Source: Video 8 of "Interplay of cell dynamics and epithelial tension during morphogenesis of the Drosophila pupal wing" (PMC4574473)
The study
The authors film the wing epithelium of living Drosophila pupae, track its cells, and use laser cuts, a mutant and a mechanical model to study how cell behaviours and tissue stresses relate to wing shape.

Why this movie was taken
It is one of the mechanical perturbations. In a wild-type wing, a UV laser was used to ablate the apical extracellular matrix lying between the anterior wing margin and the surrounding pupal cuticle, without aiming at the epithelium itself. E-Cadherin::GFP (greyscale) marks the cell outlines. Single panel: projected, stitched spinning-disk images of the dorsal cell layer. By the paper's convention distal is right and anterior is up, with hinge at left and blade at right. The printed clock runs from 21.5 to 32.2 hours after puparium formation (hAPF), about 5 min per frame; the paper puts the cut at about 22 hAPF, and whether the first frame precedes it is unclear. No scale bar.

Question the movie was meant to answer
Does ablating the matrix along the anterior margin affect the shape and area of the wing blade and the behaviour of its cells, and if so how?

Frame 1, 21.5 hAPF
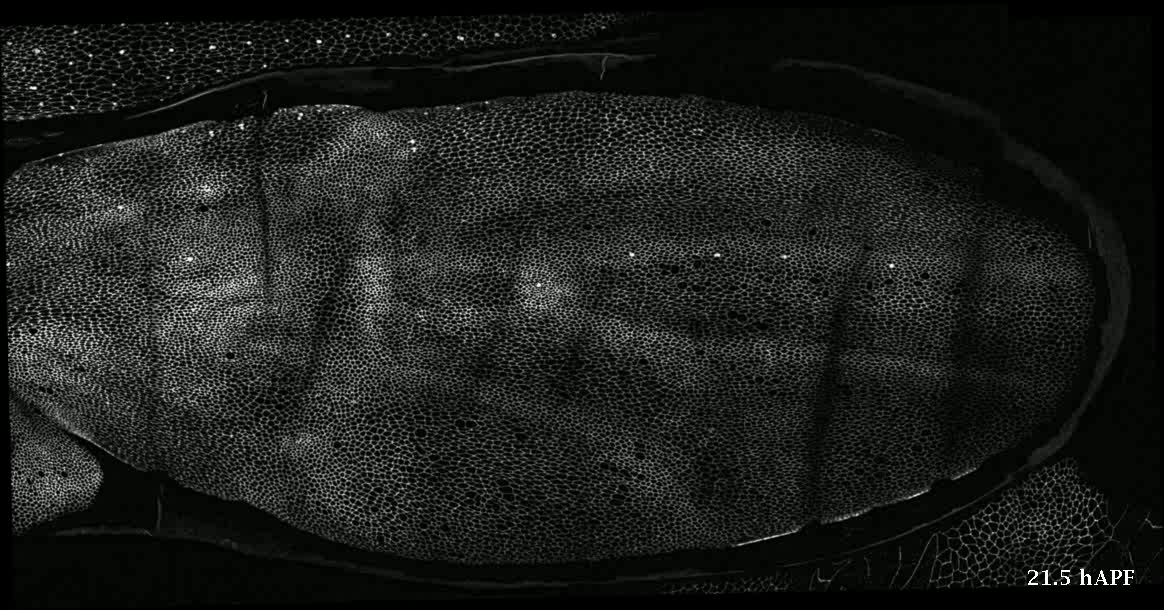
The pupal wing is a flattened epithelial sac, and we see its dorsal layer as a network of E-Cadherin-rich adherens junctions that hold the cells together and transmit actomyosin tension. An apical extracellular matrix, known from other work to require the protein Dumpy, tethers the margin to the cuticle. In normal wings the hinge contracts from about 16 hAPF while these tethers hold, putting the blade under proximodistal tension (PMC7617321). Blade cells then elongate, divide and exchange neighbours as the blade lengthens proximodistally and narrows. Cutting the anterior matrix tests whether tethering there sets blade shape, area and cell behaviour.

At 21.5 hAPF the epithelium is continuous and still broad, but the blade tapers anterodistally. Level with the most distal sensillum on the third vein (L3), the tissue in front of that vein is about half as wide as the tissue behind it, against about three-quarters in an uncut wing of this age. The anterior edge has therefore probably been freed already, though wings also differ among themselves. Many hinge cells have small, tightly packed apices, consistent with contraction already under way, though one frame cannot show it. Scattered blade cells have larger, rounder, darker apices and are probably rounding up for the last divisions. Narrow rows of densely packed cells foreshadow the veins, and the bright spots along one of them are probably its sensilla. A dark gap separates the anterior margin from the cuticle. The matrix is unlabelled, so the gap itself cannot tell us whether the tether is intact.

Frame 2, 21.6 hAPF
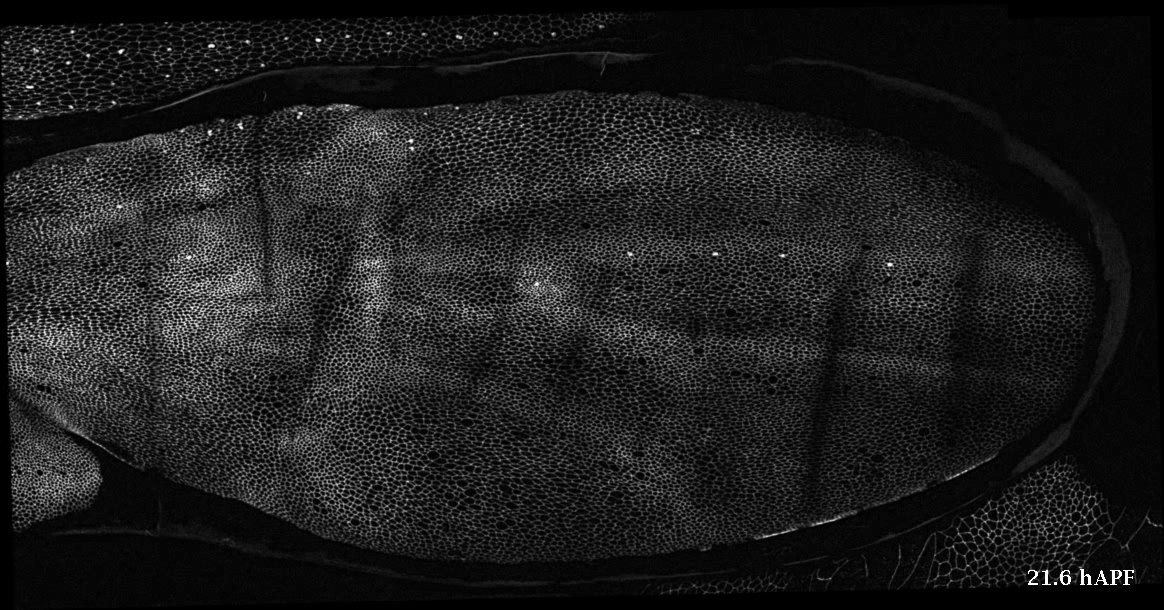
The wing epithelium keeps its shape over these five minutes while individual cells move through division. In the hinge, at least two cells have newly widened into dark, rounded apices, while another that was round before has lost that shape. Others, including a neighbouring pair near the posterior edge, stay round. This turnover within minutes supports the earlier reading of mitotic rounding, in which cortical tension and osmotic swelling round the cell up before cytokinesis, though no daughter pair can be followed here.

The anterior margin keeps its contour and its distance from the cuticle, with no visible recoil. Freeing a tensed edge should let it retract quickly, so either the tether is still intact or the cut came earlier and the immediate response is already over. The vein sensilla shift very slightly toward the hinge, as hinge contraction would pull them, but so small a displacement over one interval cannot be separated from drift.

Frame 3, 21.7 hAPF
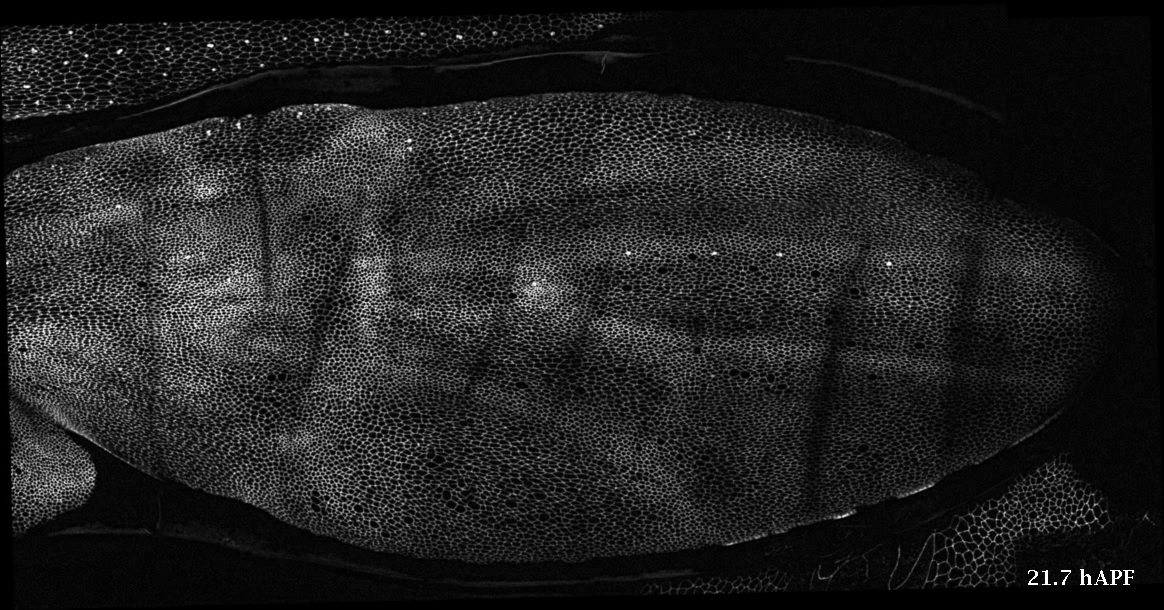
The epithelium keeps cycling cells through mitosis without a detectable mechanical response. In the hinge, two separate rounded cells and the adjacent pair near the posterior edge have returned to small apices resembling their neighbours'. One cell farther distal, by contrast, has widened further, while several stay round, including another adjacent pair. Losing roundness within about five minutes fits cells finishing cytokinesis and re-spreading, and the vanished pair were probably new daughters, though their junctions were not followed.

The anterior margin holds its contour and its gap from the cuticle along the hinge and most of the blade, so no tether gives way during these minutes, and if the cut came earlier, its fast response is over. The distal tip blurs just as the cuticle rim around it disappears, which points to a change in focus or projection there, so its apparent shape cannot be read as recoil. The sensilla again sit marginally closer to the hinge, consistent with slow contraction there but still within possible drift.

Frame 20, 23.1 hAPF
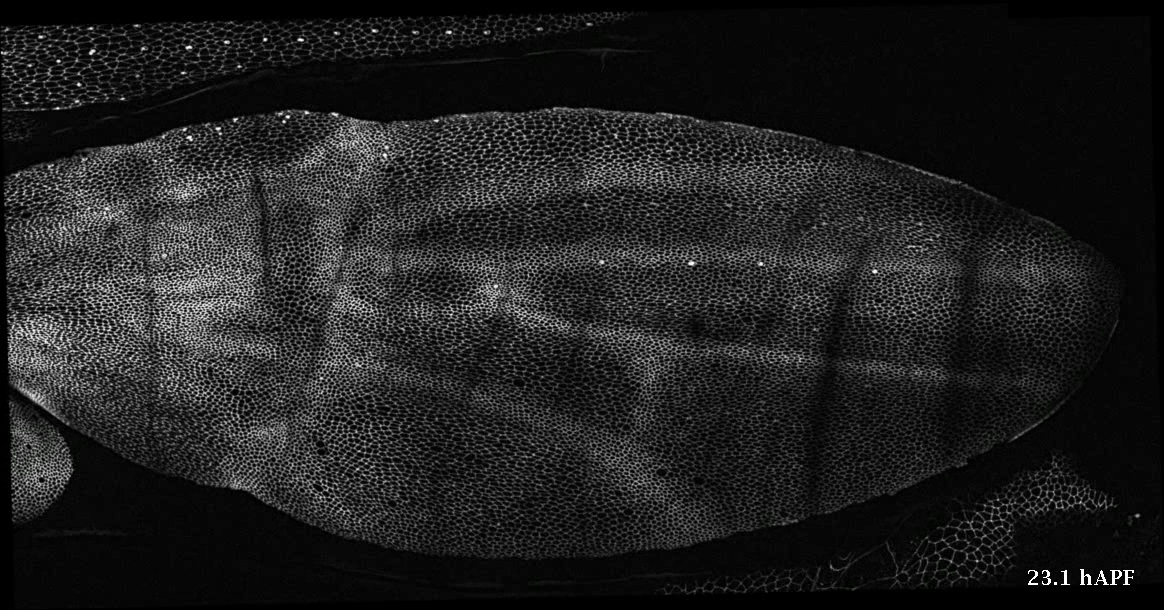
Hinge contraction is now visibly drawing the blade proximally, and the blade stretches rather than translating. The sensilla along the vein all shift toward the hinge, the proximal ones much farther than the distal ones, so the L3 row lengthens by about 5% while the tip barely moves. This gradient rules out uniform drift, the doubt raised earlier, and suggests the distal tether still holds. Blade cells take up part of the stretch: their apices become more elongated along the proximodistal axis, most strongly in the proximal blade.

The blade also narrows by about 3%. Its anterior margin withdraws more than the posterior margin moves, and notches sharpen at the hinge–blade boundary. An uncut wing of this age also narrows mainly from its anterior side, so the asymmetry alone is not evidence of the cut. Here, however, the anterior margin moves inward about three times as far, and L3 shifts posteriorly, which it does not do in the uncut wing. Both fit a loss of anterior anchorage. The movement is steady from frame to frame, a creep with no abrupt recoil.

Meanwhile, far fewer blade cells are rounded, so the division wave is probably ebbing. The veins and the posterior crossvein sharpen as rows of small, E-Cadherin-dense apices between wider intervein cells, probably reflecting vein-cell apical constriction.

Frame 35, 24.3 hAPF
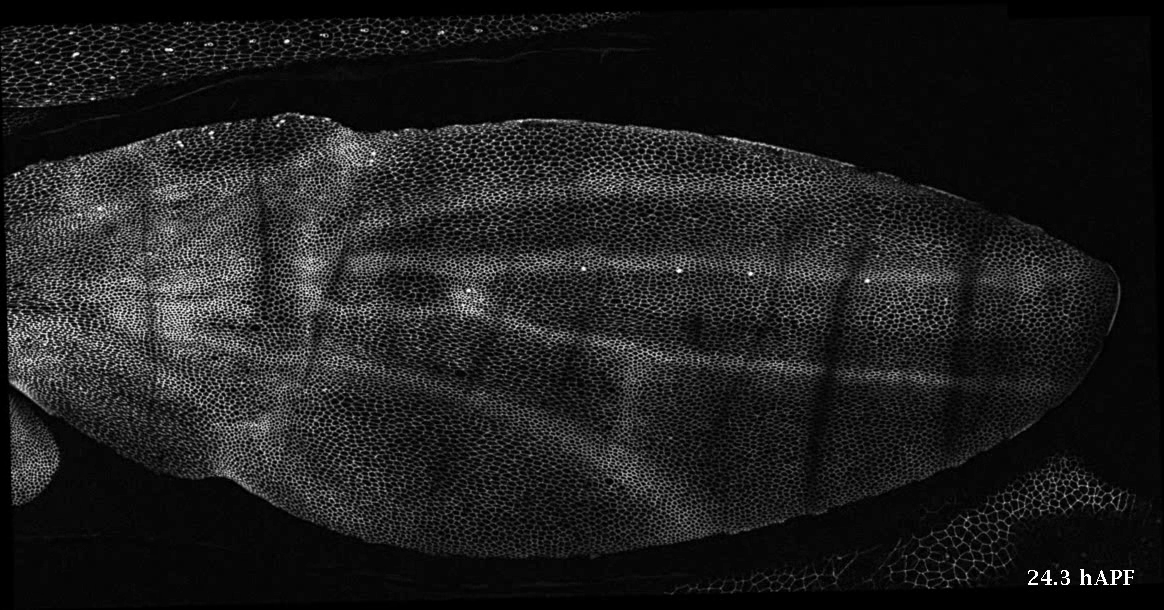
Hinge contraction keeps stretching the blade against a distal anchor that still holds. The most proximal blade sensillum, near the anterior crossvein, moves toward the hinge several times farther than the most distal one on L3, while the tip hardly moves. The distance between the two grows by roughly 5%, and the L3 row itself by about 4%. The shift is steady across the hour, as expected from ongoing contraction rather than elastic recoil. The hinge–blade notches deepen, especially posteriorly.

The blade's narrowing is clearly one-sided. The anterior blade margin moves inward and the sensilla shift posteriorly, while the posterior margin stays almost still. In an uncut wing of this age the anterior margin moves inward less than half as far and L3 holds its level. This strengthens the case for lost anterior anchorage, with posterior attachments probably still holding.

Blade cells remain strongly elongated along the proximodistal axis, especially in the proximal blade, but on the whole they no longer elongate further even though the tissue does. Neighbour exchange is probably beginning to supply the extension, although it was not tracked. Rounded cells remain sparse and the vein rows sharpen, so division is probably still subsiding as the vein pattern is refined.

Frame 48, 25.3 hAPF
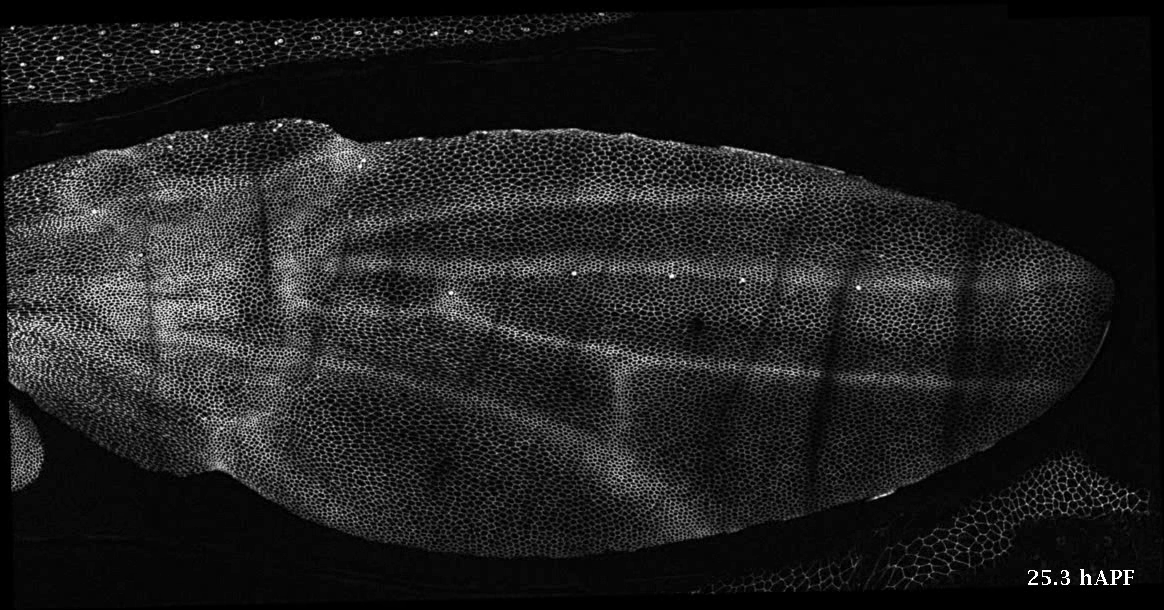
Blade cells begin to relax. Across the blade their apices lose part of their proximodistal elongation, while the L3 row keeps the length it has reached. Cells that round up inside tissue that does not shorten must be exchanging neighbours or otherwise rearranging, so stretch stored in cell shape is probably being converted into lasting tissue shape, as in other wild-type wings (PMC10843330).

Hinge contraction still draws the blade proximally, but the strain is no longer spread along the whole blade. The most proximal blade sensillum moves toward the hinge about twice as far as the others. The more distal sensilla move together and keep their spacing, so measurable stretch is now concentrated in the proximal blade. A bright hinge sensillum moves less than this proximal blade sensillum, so the tissue between them is shortening, more direct evidence of contraction there.

The tip now retreats slightly too, so the earlier picture of a distal anchor holding almost still needs softening: it may be yielding a little, though a small drift could add to this.

The anterior margin continues inward and the sensilla shift posteriorly, while the posterior blade margin stays nearly still. The inward creep is at least twice that of an uncut wing, as expected from lost anterior tethering. Isolated hinge cells still round up briefly, probably the last divisions, and the veins remain sharp.

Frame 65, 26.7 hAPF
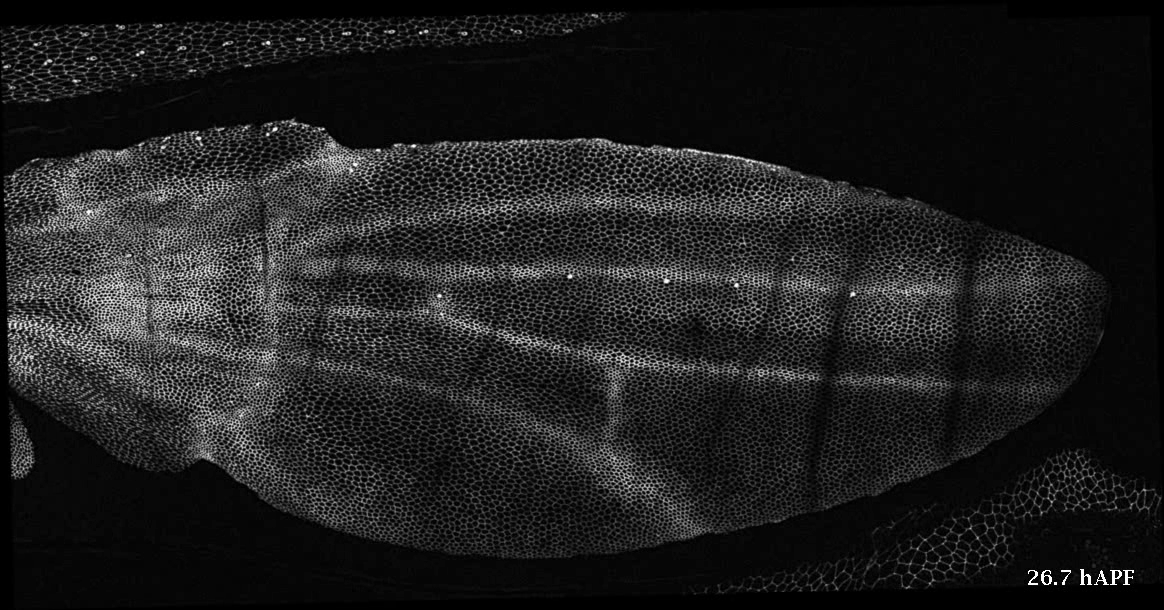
Hinge contraction continues to pull on the blade, but the distal half now travels almost as one piece instead of stretching. The dense cell band at the hinge–blade boundary moves proximally the most, the proximal blade sensillum about half as far, and the distal sensilla and tip less again, by similar amounts. Extension is therefore confined largely to the proximal blade, while the distal hinge shortens. The surrounding epithelium does not retreat with the tip, which makes drift less likely and suggests the distal attachment yields slowly or remodels.

Blade cells keep relaxing toward rounder apices, fastest in the distal and middle blade and more slowly in the still-stretching proximal blade. The L3 row neither lengthens nor shortens meanwhile, so rearrangement is probably absorbing the earlier elongation.

The posterior crossvein moves slightly farther than L3 sensilla at a similar level. Some of the proximal sensillum's extra movement, earlier read as stretch, may therefore be shear between vein tracks, since it lies posterior to the L3 row.

The anterior margin still creeps inward, two to three times as far as in an uncut wing over this period, and L3 again shifts posteriorly, while the posterior margin barely moves. The blade narrows by about 2%, consistent with weakened anterior anchorage.

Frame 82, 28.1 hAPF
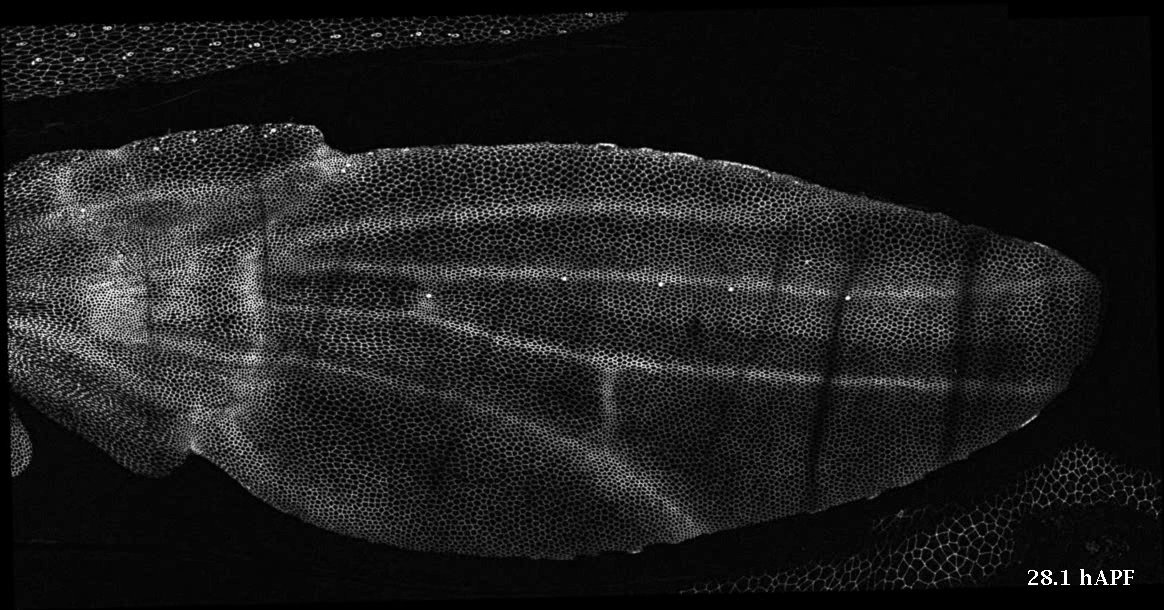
Contraction of the distal hinge still drives the deformation, and it has sharpened the hinge–blade boundary. There, a dense arc of small-apex cells moves proximally more than twice as far as the bright hinge sensillum, so the tissue between them shortens by about 5%. The arc also looks more compact, though part of its brightening comes from leaving a dark stitching seam. The posterior notch moves inward as well as proximally, so the hinge is tapering too, probably by apical constriction and cell rearrangement.

The blade follows unevenly. Its most proximal sensillum moves about twice as far as the L3 sensilla, which keep their spacing. The tip retreats at least as far as they do, so the distal blade is no longer visibly lengthening and its attachment is probably still yielding. Proximal blade cells now lose elongation as well, joining the relaxation already seen farther distally.

The anterior margin creeps inward and the L3 sensilla shift posteriorly, while the posterior blade margin stays nearly still. Narrowing is down to a percent or so, little more than in an uncut wing of this age. The anterior margin's extra inward movement has therefore largely run its course, although the posterior shift of L3, absent from the uncut wing, continues.

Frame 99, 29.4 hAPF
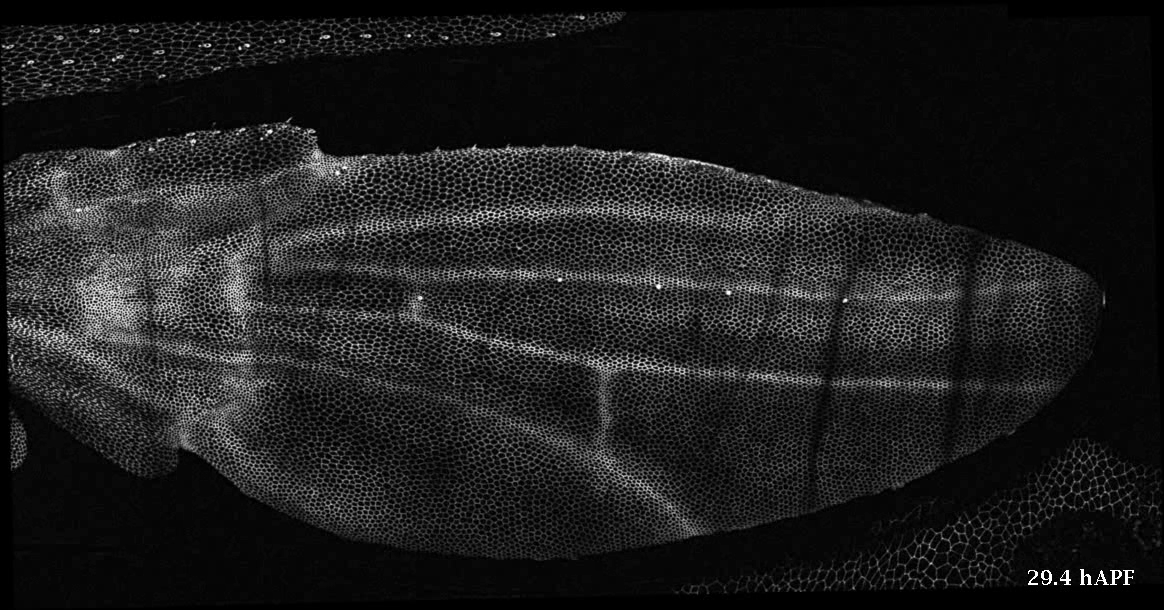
The distal hinge keeps contracting, so its pull on the blade persists and still fades with distance. The dense arc at the hinge–blade boundary moves proximally more than twice as far as the bright hinge sensillum, shortening the tissue between them by roughly 4%. The arc also bows more, and the posterior notch follows it, consistent with continued small-apex packing and rearrangement.

The L3 row is not quite rigid now: its most proximal sensillum moves farther toward the hinge than the distal three, so the gap behind it widens by a few percent while those three keep their spacing. The tip shows no clear retreat, which suggests its attachment is holding again and earlier yielding was intermittent, though its edge varies with focus.

The anterior margin and L3 shift slightly posteriorly while the posterior margin stays nearly still, so narrowing is now well under a percent or so. Regularly spaced points become visible along the proximal anterior blade margin, probably emerging sensory bristles.

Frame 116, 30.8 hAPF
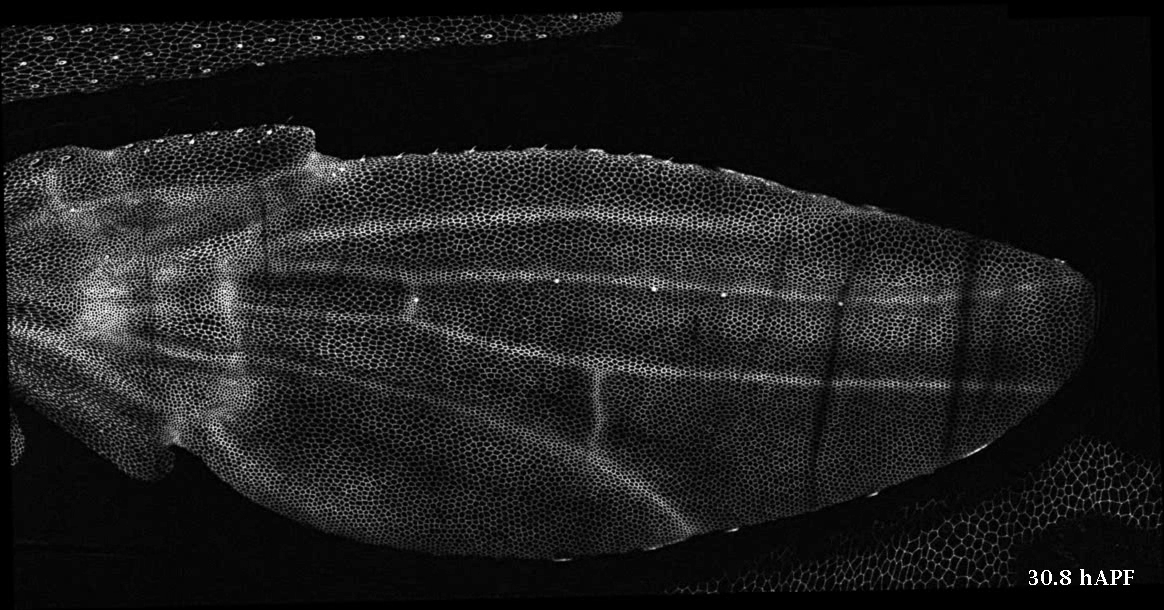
The blade is now mostly being carried toward the hinge rather than stretched. The L3 sensilla and the posterior crossvein move proximally by similar small amounts, and the most distal sensilla move at least as far as the most proximal, so the widening last seen behind the first L3 sensillum has not continued. The tip may also retreat gradually, weakening my suggestion that its attachment was holding again, though blur at its edge and slight drift limit precision.

The dense arc at the hinge–blade boundary still moves somewhat less than twice as far as the bright hinge sensillum, so the distal hinge keeps shortening, by about 3%. That is slower than before, probably because contraction there is beginning to subside, while more proximal hinge still pulls. The L3 region shifts slightly posteriorly against a nearly fixed posterior margin, but the blade's width hardly changes, so one-sided narrowing is almost over.

Differentiation continues: the short spikes at regular intervals on the proximal anterior blade margin have grown longer, supporting the earlier reading of sensory bristles, probably driven outward by actin bundles.

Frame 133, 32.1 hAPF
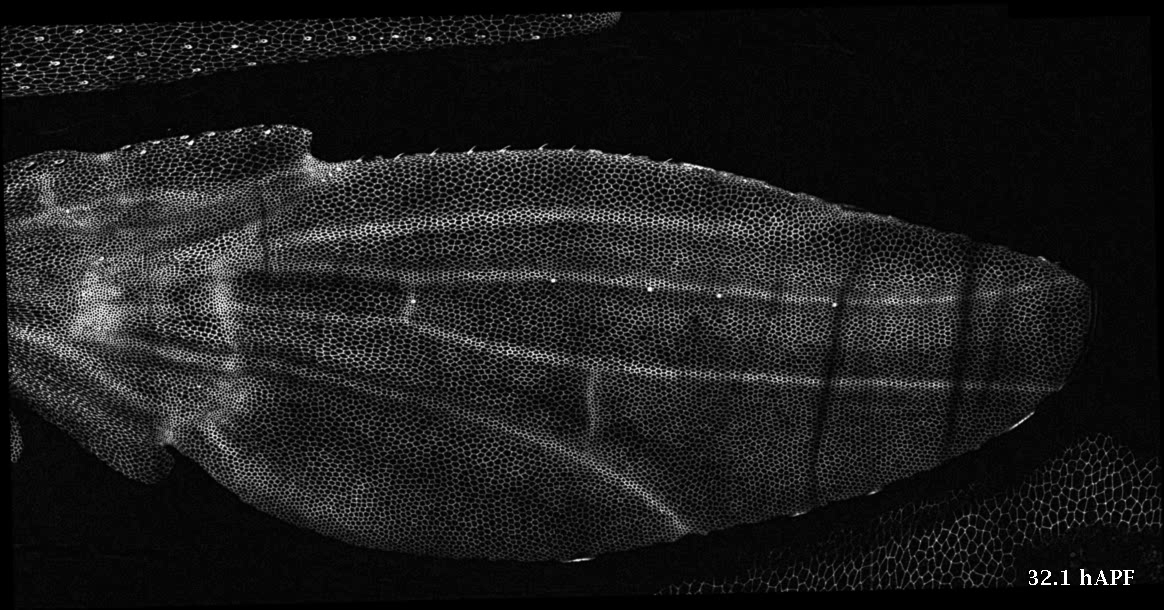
The wing is settling into its final shape for this movie: the blade is still drawn slowly toward the hinge but no longer stretches. The L3 sensilla and the posterior crossvein shift proximally by similar small amounts, and the most distal sensillum moves at least as far as the most proximal, so the row has not lengthened. The bright hinge sensillum moves about as far as the dense hinge–blade arc. Shortening between them has therefore stopped, supporting the earlier reading of subsiding contraction there, with residual pull probably coming from more proximal hinge.

The anterior and posterior blade margins now hold still, so one-sided narrowing has effectively ended without a sudden collapse. That fits a new force balance. An uncut wing is almost as still at this age, so coming to rest is part of the normal programme and the cut has not visibly delayed it.

The posterior crossvein's E-Cadherin signal fades gradually, perhaps through junction remodelling, though a focal change could also dim it. Margin bristles remain regularly spaced and projecting as differentiation proceeds.

